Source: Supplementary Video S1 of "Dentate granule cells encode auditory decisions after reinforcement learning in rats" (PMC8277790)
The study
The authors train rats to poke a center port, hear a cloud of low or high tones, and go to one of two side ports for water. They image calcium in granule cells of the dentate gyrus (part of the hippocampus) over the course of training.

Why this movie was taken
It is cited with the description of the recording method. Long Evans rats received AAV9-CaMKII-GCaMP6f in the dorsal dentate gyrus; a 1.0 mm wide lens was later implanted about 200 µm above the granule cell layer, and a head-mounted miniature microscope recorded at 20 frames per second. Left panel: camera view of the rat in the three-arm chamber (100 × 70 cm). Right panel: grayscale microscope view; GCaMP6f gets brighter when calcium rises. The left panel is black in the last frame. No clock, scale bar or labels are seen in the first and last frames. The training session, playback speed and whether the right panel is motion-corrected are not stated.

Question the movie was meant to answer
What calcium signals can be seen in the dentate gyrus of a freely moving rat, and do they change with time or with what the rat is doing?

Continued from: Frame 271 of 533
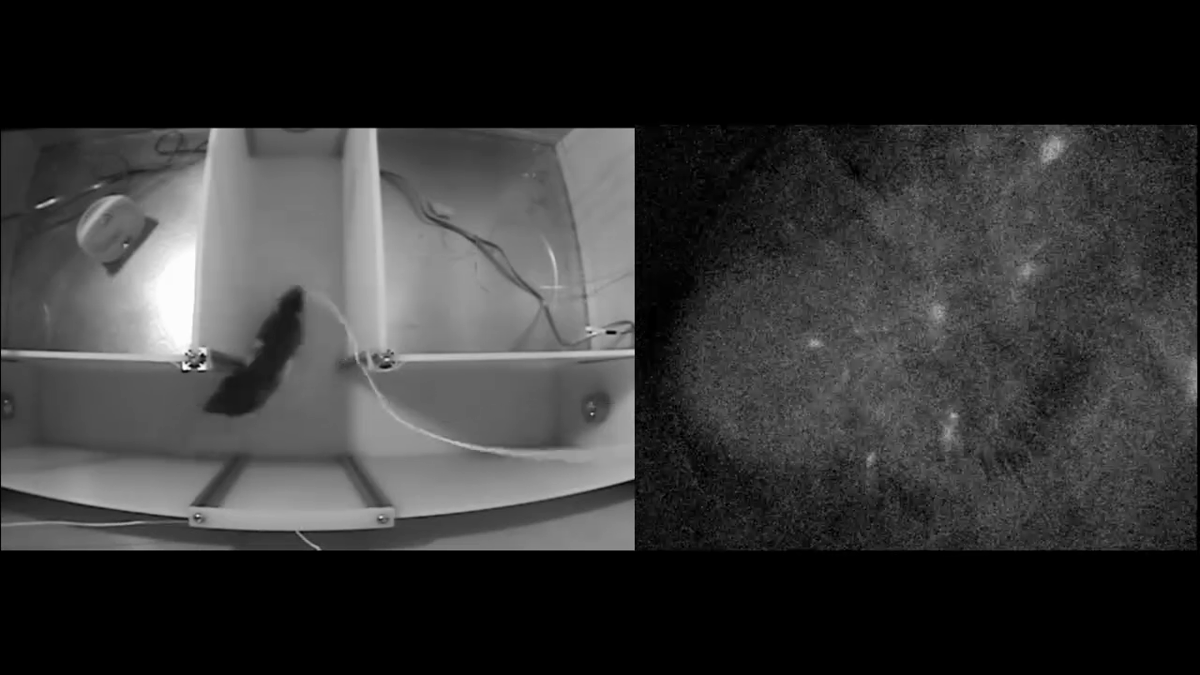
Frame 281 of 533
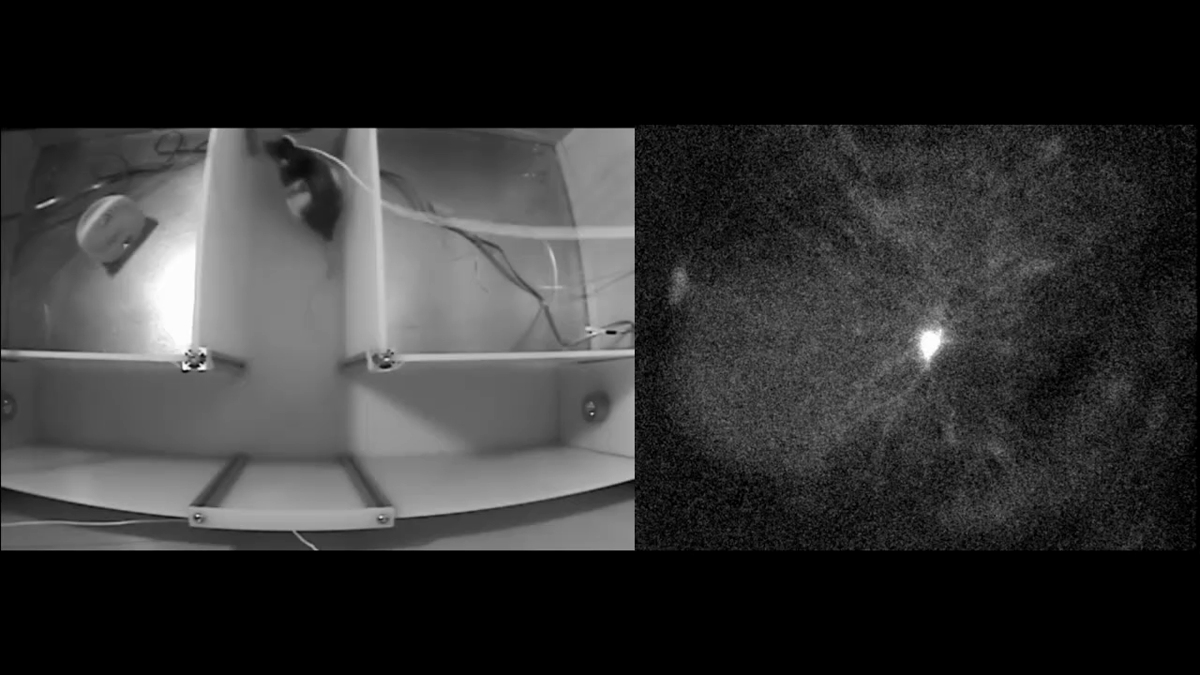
The granule cells quieten during the run up the central arm, then a few fire in sequence as the rat reaches its end, probably at the centre port. The cells active at departure sink toward background, and an edge source flares and dims just before the rat stops. On arrival, a source at the opposite edge and the radial soma brighten almost together, as they did during the side-arm stops. The soma climbs to one of the strongest signals so far as the rat angles its body aside, while the edge source is already fading.

Fine processes radiate from this soma at its peak, after the soma itself has brightened. They are probably dendrites, filled by a burst whose spikes spread back into them, though synaptic input could contribute and dim branches may simply have been undetectable earlier. Light over the soma and its wider surroundings rises from background, so a sharper focus on a constant signal would not explain it.

This cell fired with the same partner and the same branches at the side port, so its burst is not specific to the centre port, tone or choice. It comes about 48 frames after its last onset, sooner than before, so the pace is not fixed. Something about the visit may have hastened it, but one case cannot show that.

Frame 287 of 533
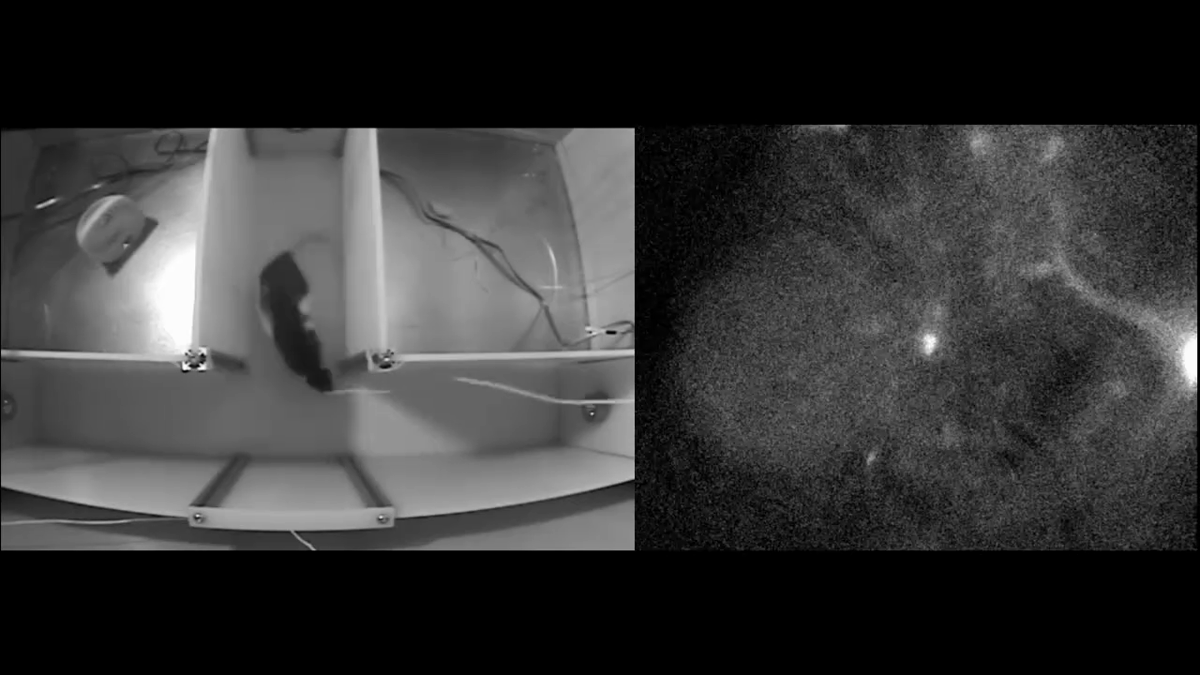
The granule-cell population stays active this time as the rat turns from the probable centre port and runs out of the central arm. On the last two such trips, compact activity nearly vanished, so running from this port does not by itself silence the cells.

The soma that peaked at the port declines steadily, and its fine radial branches are lost while it is still bright, again fitting faster calcium clearance from thin dendrites. As the rat turns, a small spot and several sources along one margin brighten; the spot is already fading by the end of the run.

Late in the run, the edge cell with the tapering process bursts again. Its soma brightens first, closely followed by the thick process that tapers away from it and forks. That shape favours a dendrite of the edge cell, probably filled as a burst spreads back from the soma, though local dendritic spikes could contribute. The cell has fired on leaving a side arm, during side-arm stops and now on a run from the centre port, each time after sources that usually precede it. Its place in the sequence therefore predicts its firing better than location or running does.

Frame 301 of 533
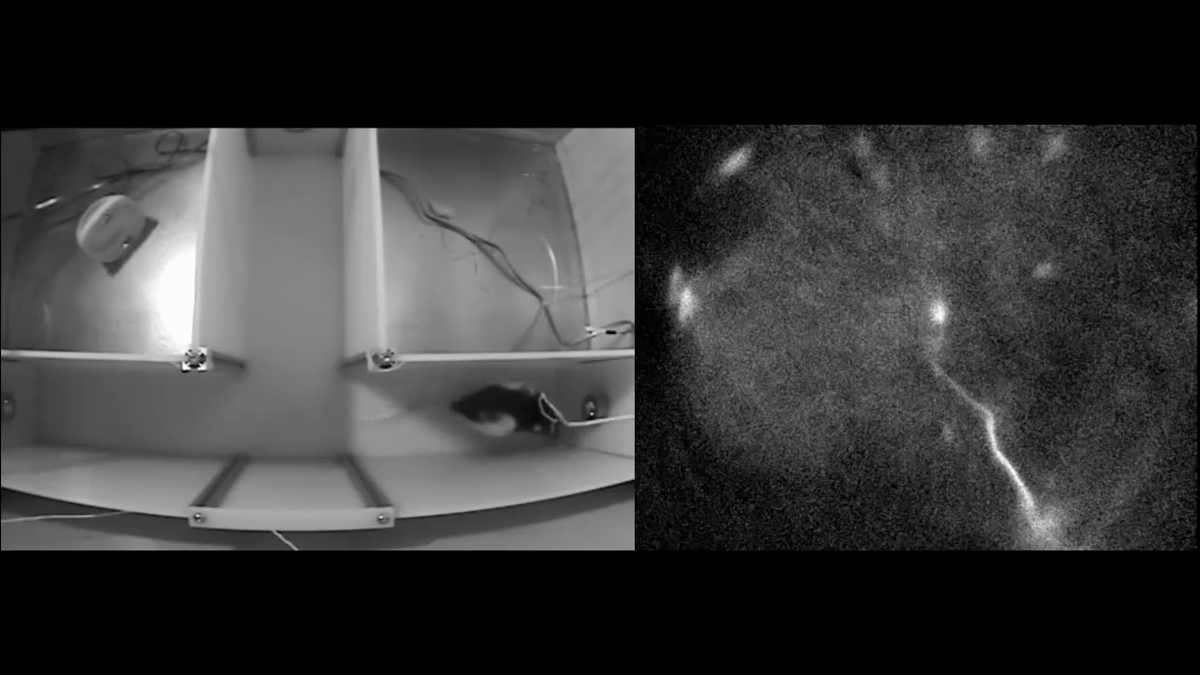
The granule cells stay active through arrival at the side arm, so the near silence seen on earlier arrivals is not a fixed response to arriving. The edge cell's burst ends during the run: its forked process disappears first and its soma fades over the first part of the stop, as expected if calcium clears faster from the thin neurite. Another marginal soma flares as the rat reaches the port and then fades.

In the centre, the radial soma dims while its immediate neighbour brightens, a handover between two cells. Near another margin, fine processes fan out briefly, then vanish as the adjacent soma brightens. If they are its dendrites, local dendritic activity may have preceded somatic firing. As the rat draws its head back, the long kinked process lights up abruptly along the path it took before. It is brightest toward the edge source, while the central soma was already bright without it, so the edge cell now seems the likelier owner, though differences in depth could mislead.

These are the cells that took over in the second half of the previous pass, in much the same order, and the kinked process again follows the tapering-process cell by about 12 to 14 frames. That pass ran in the opposite side arm, so this version of the sequence is not tied to one arm.

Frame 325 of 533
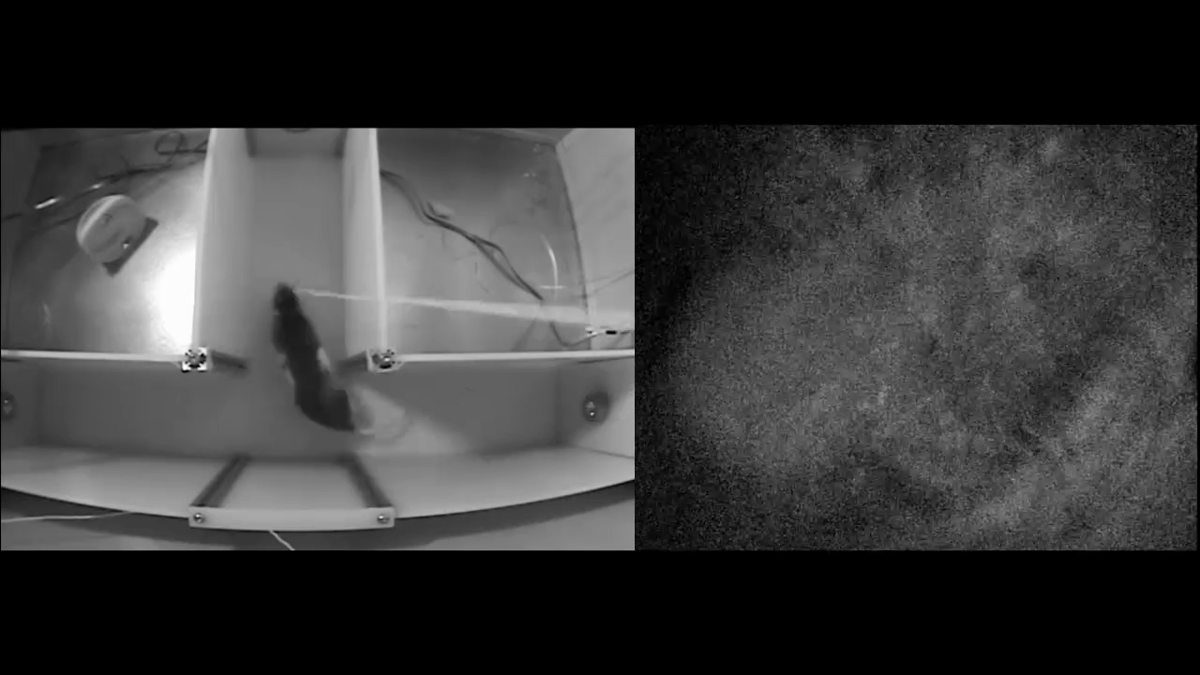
The granule cells wind down before the rat leaves, unlike earlier departures, when firing carried on into the turn. The long kinked process collapses first, almost together with the glow of the edge source, while the central soma stays bright and fades much more gradually. This strengthens the case that the process belongs to the edge cell. Several somata along one margin brighten as the rat turns its head from the port and stay visible while it pauses, and a faint neighbour of the central soma appears briefly. Nearly all have faded by the turn; one marginal cell lingers into the run, and by the central arm no clear compact source remains.

The broad band, previously weak on departure, now rises during the run and brightens further with the surrounding field. It therefore has no fixed place in the trial. Its rise as somata fall quiet could reflect shared neuropil input with somatic inhibition, but focus, blood volume or image scaling could also contribute.

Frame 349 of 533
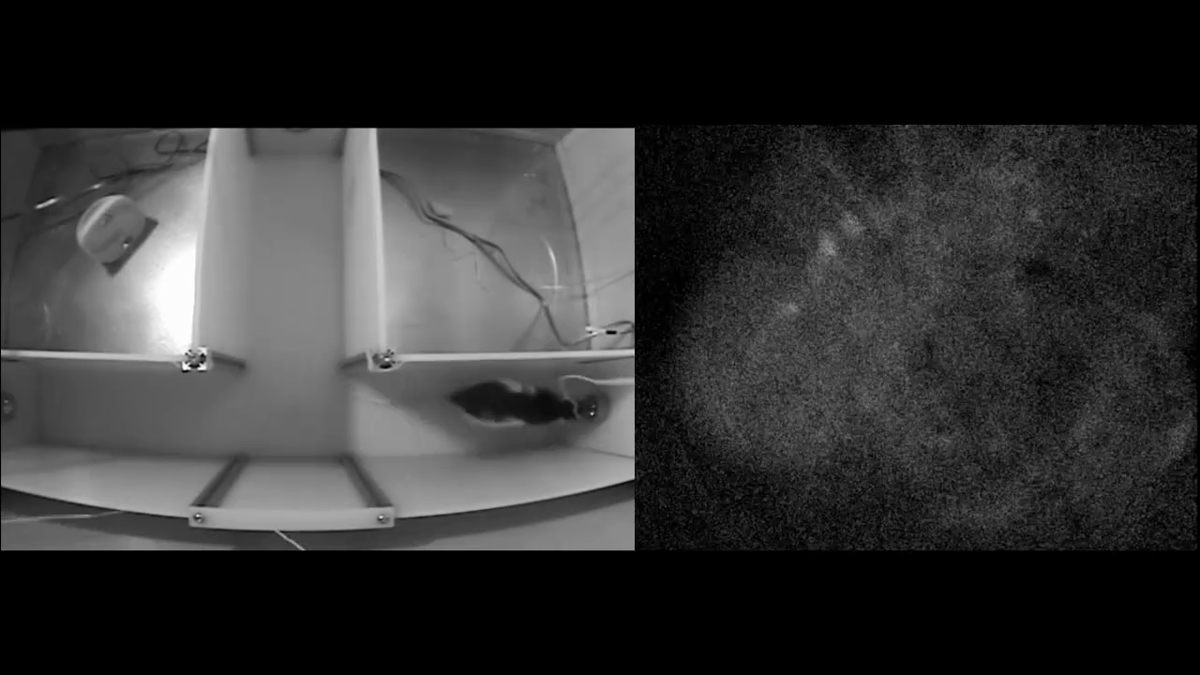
The granule cells fire weakly on the way to the probable centre port, nearly fall silent as the rat turns away, and resume just before it reaches the side port. A few faint somata appear during the run up the central arm and shift in relative strength at its end, but almost none stands out during the turn and first part of the return. The last return was active, so this quiet varies between trips.

Late in the run an edge source flares, with a thin process lit further into the field. By the time the rat is at the port the process has gone, the edge source is faint, and several somata along the opposite margin have brightened. The edge flare is not the tapering-process cell; it matches the source that flared just before the rat stopped at the centre port on the previous trip. It has thus fired near the end of runs to two different ports, so approach to a port could drive it, though two events cannot show that. The somata on the opposite margin had little part in earlier passes.

The broad band persists through the port visit and return, then fades around arrival, again without a fixed place in the trial.

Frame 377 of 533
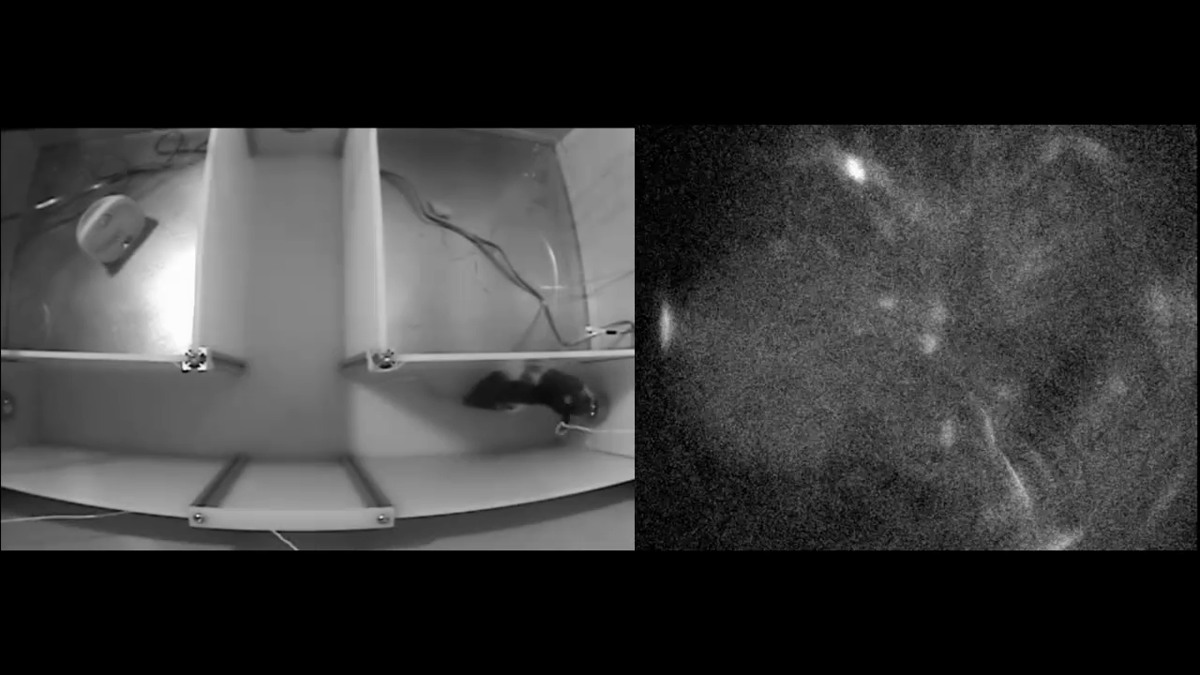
The cells replay their original sequence almost in full, this time in the opposite side arm and with only a small bend of the rat's body. The opposite-edge partner comes and goes, a compact soma with a short process flares and nearly vanishes, a marginal source brightens, and the edge cell with the tapering process bursts; its process is lost before its soma. The radial soma follows with fine branches, probably dendrites filled by back-spreading spikes, which fade while it is still bright. It fired before the edge cell on most passes, so the order is not rigid.

The second half returns to its first version. The opposite edge cell flares with its fan of glow about 12 frames after the tapering-process cell, a marginal soma climbs, and the kinked process lights up about 14 frames after it, leading to its edge source while the central somata are dim. That further favours the edge cell as owner.

The same cells and intervals now appear in both arms, so neither port can be the cause. In mice, entorhinal cortex, which feeds the dentate gyrus, can produce slower repeating sequences that continue through running and rest (PMC10781645). Similar input could pace these cells, but this is a guess; reward or licking may still bias when a pass begins.

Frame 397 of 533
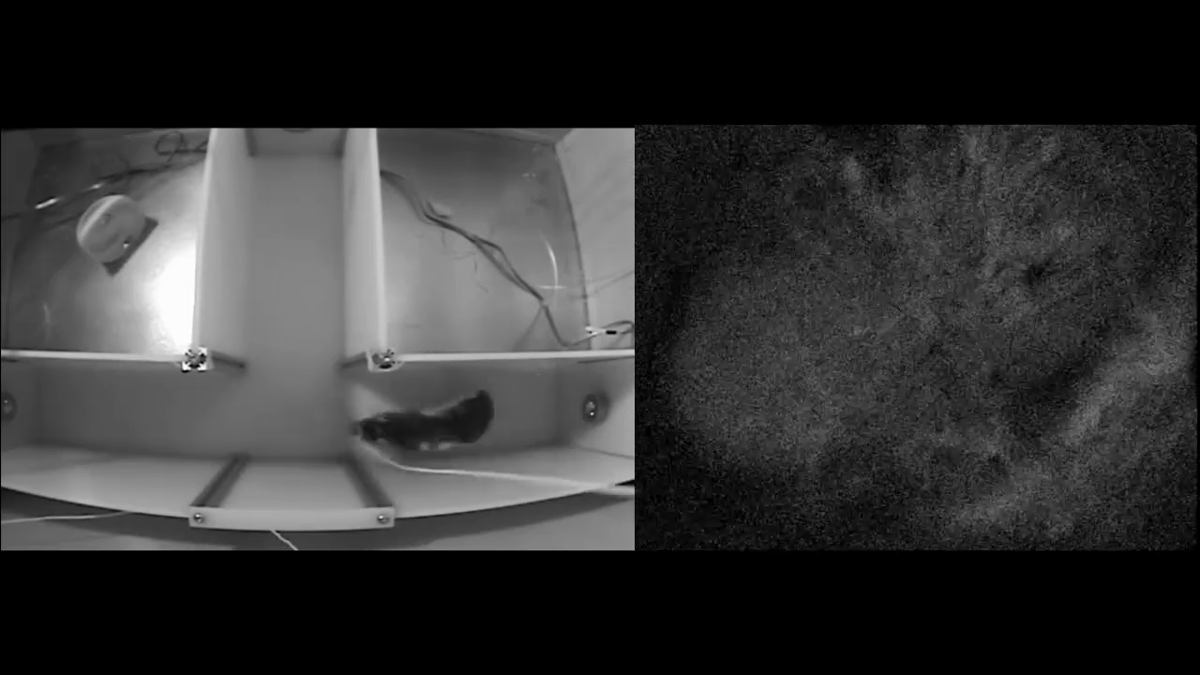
The granule cells end the sequence and fall nearly silent before the rat leaves, so the loss of firing precedes turning and running. The kinked process fades together with its edge source within a few frames. Meanwhile a new soma flares with fine processes beside it, then fades quickly, whereas the marginal soma that was already bright declines gradually until only a trace remains. No clear compact source stands out in the turn or run.

As these cells fade, a strong source lights up inside the broad band, with at least two long thin processes converging on it: one reaches across the field and one curves back toward the margin. This is probably one cell filling its dendrites during a burst. A source in this part of the band also flared after two earlier passes, so it may close the sequence. Its processes vanish within a few frames while its glow spreads along the band and then weakens.

The rat holds its posture during this rise, which makes running or turning an unlikely cause. The remaining band may be shared input to neuropil, perhaps with inhibition restraining somata; out-of-focus cells, slow focus drift or blood volume remain possible. The end of drinking could accompany the shutdown, but licking cannot be seen.

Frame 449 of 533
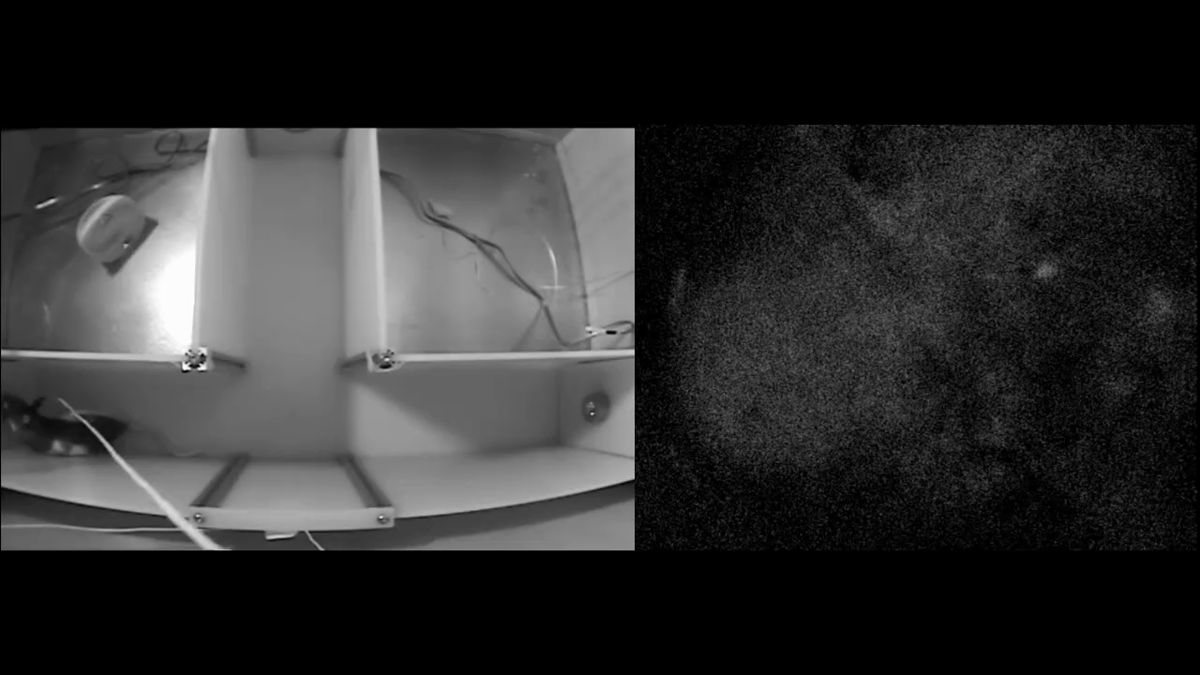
The granule cells stay nearly quiet through the central-arm visit and run, then resume firing at the side port. This time the rat has gone to the arm opposite the one it just left, so quiet arrival followed by firing is not tied to one arm. A long quiet also follows most completed passes of the sequence, so the silence may belong to the sequence more than to arrival.

On leaving, a small source beside the band brightens with a faint thin process, weakening by the central arm's end. Once the rat has settled, a soma with a long thin process lights up, then the multipolar soma flares strongly with thick processes leaving it in opposite directions. The opposite-edge partner follows a few frames later, the opening order of earlier passes. By the end the processes and the multipolar soma have faded, while the first soma remains as a dim spot, again fitting faster clearance from neurites.

The multipolar shape with thick processes in the plane of view is not the usual cone of granule cell dendrites. A hilar mossy cell is possible, since these have wider proximal dendrites than granule cells (PMC3572871); the movie cannot identify it.

The broad band persists through the run and arrival, then fades. The whole field dims with it, so lower shared input, focus and image scaling cannot be separated.

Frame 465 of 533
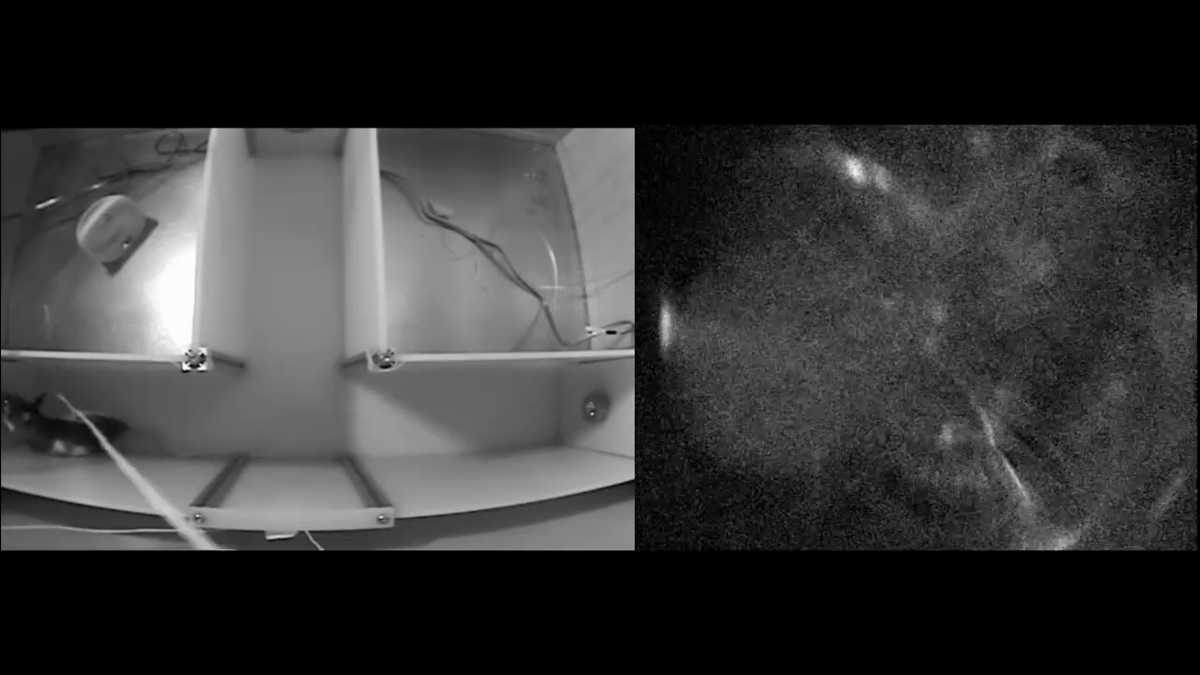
The cells continue the sequence in this arm while the rat barely moves, at the same spacing as before. The edge cell with the tapering process bursts first, its thick process reaching past the dim soma left from before; a second process and a smaller edge source light up with it. The processes vanish while the edge soma is still bright, and the dim soma outlasts them, so the thick process belongs to the edge cell.

The radial soma then flares and fades, the marginal pair brightens, and the opposite edge cell flares with its fan of glow, about 12 frames after the tapering-process cell. Last, the kinked process lights up, leading to its edge source, while central somata stay dim. The kinked process has now appeared at this point in the sequence in the central arm and in both side arms, so its cell does not respond to one place.

Because activity jumps between distant edges and the centre, this does not look like a wave sweeping through neighbouring cells. Slow calcium waves caused by the viral indicator are known from CA1 and CA3, but were not found in dentate gyrus (PMC11265795). A learned or internally paced order remains possible, and reward or licking could favour its start; drinking still cannot be seen.

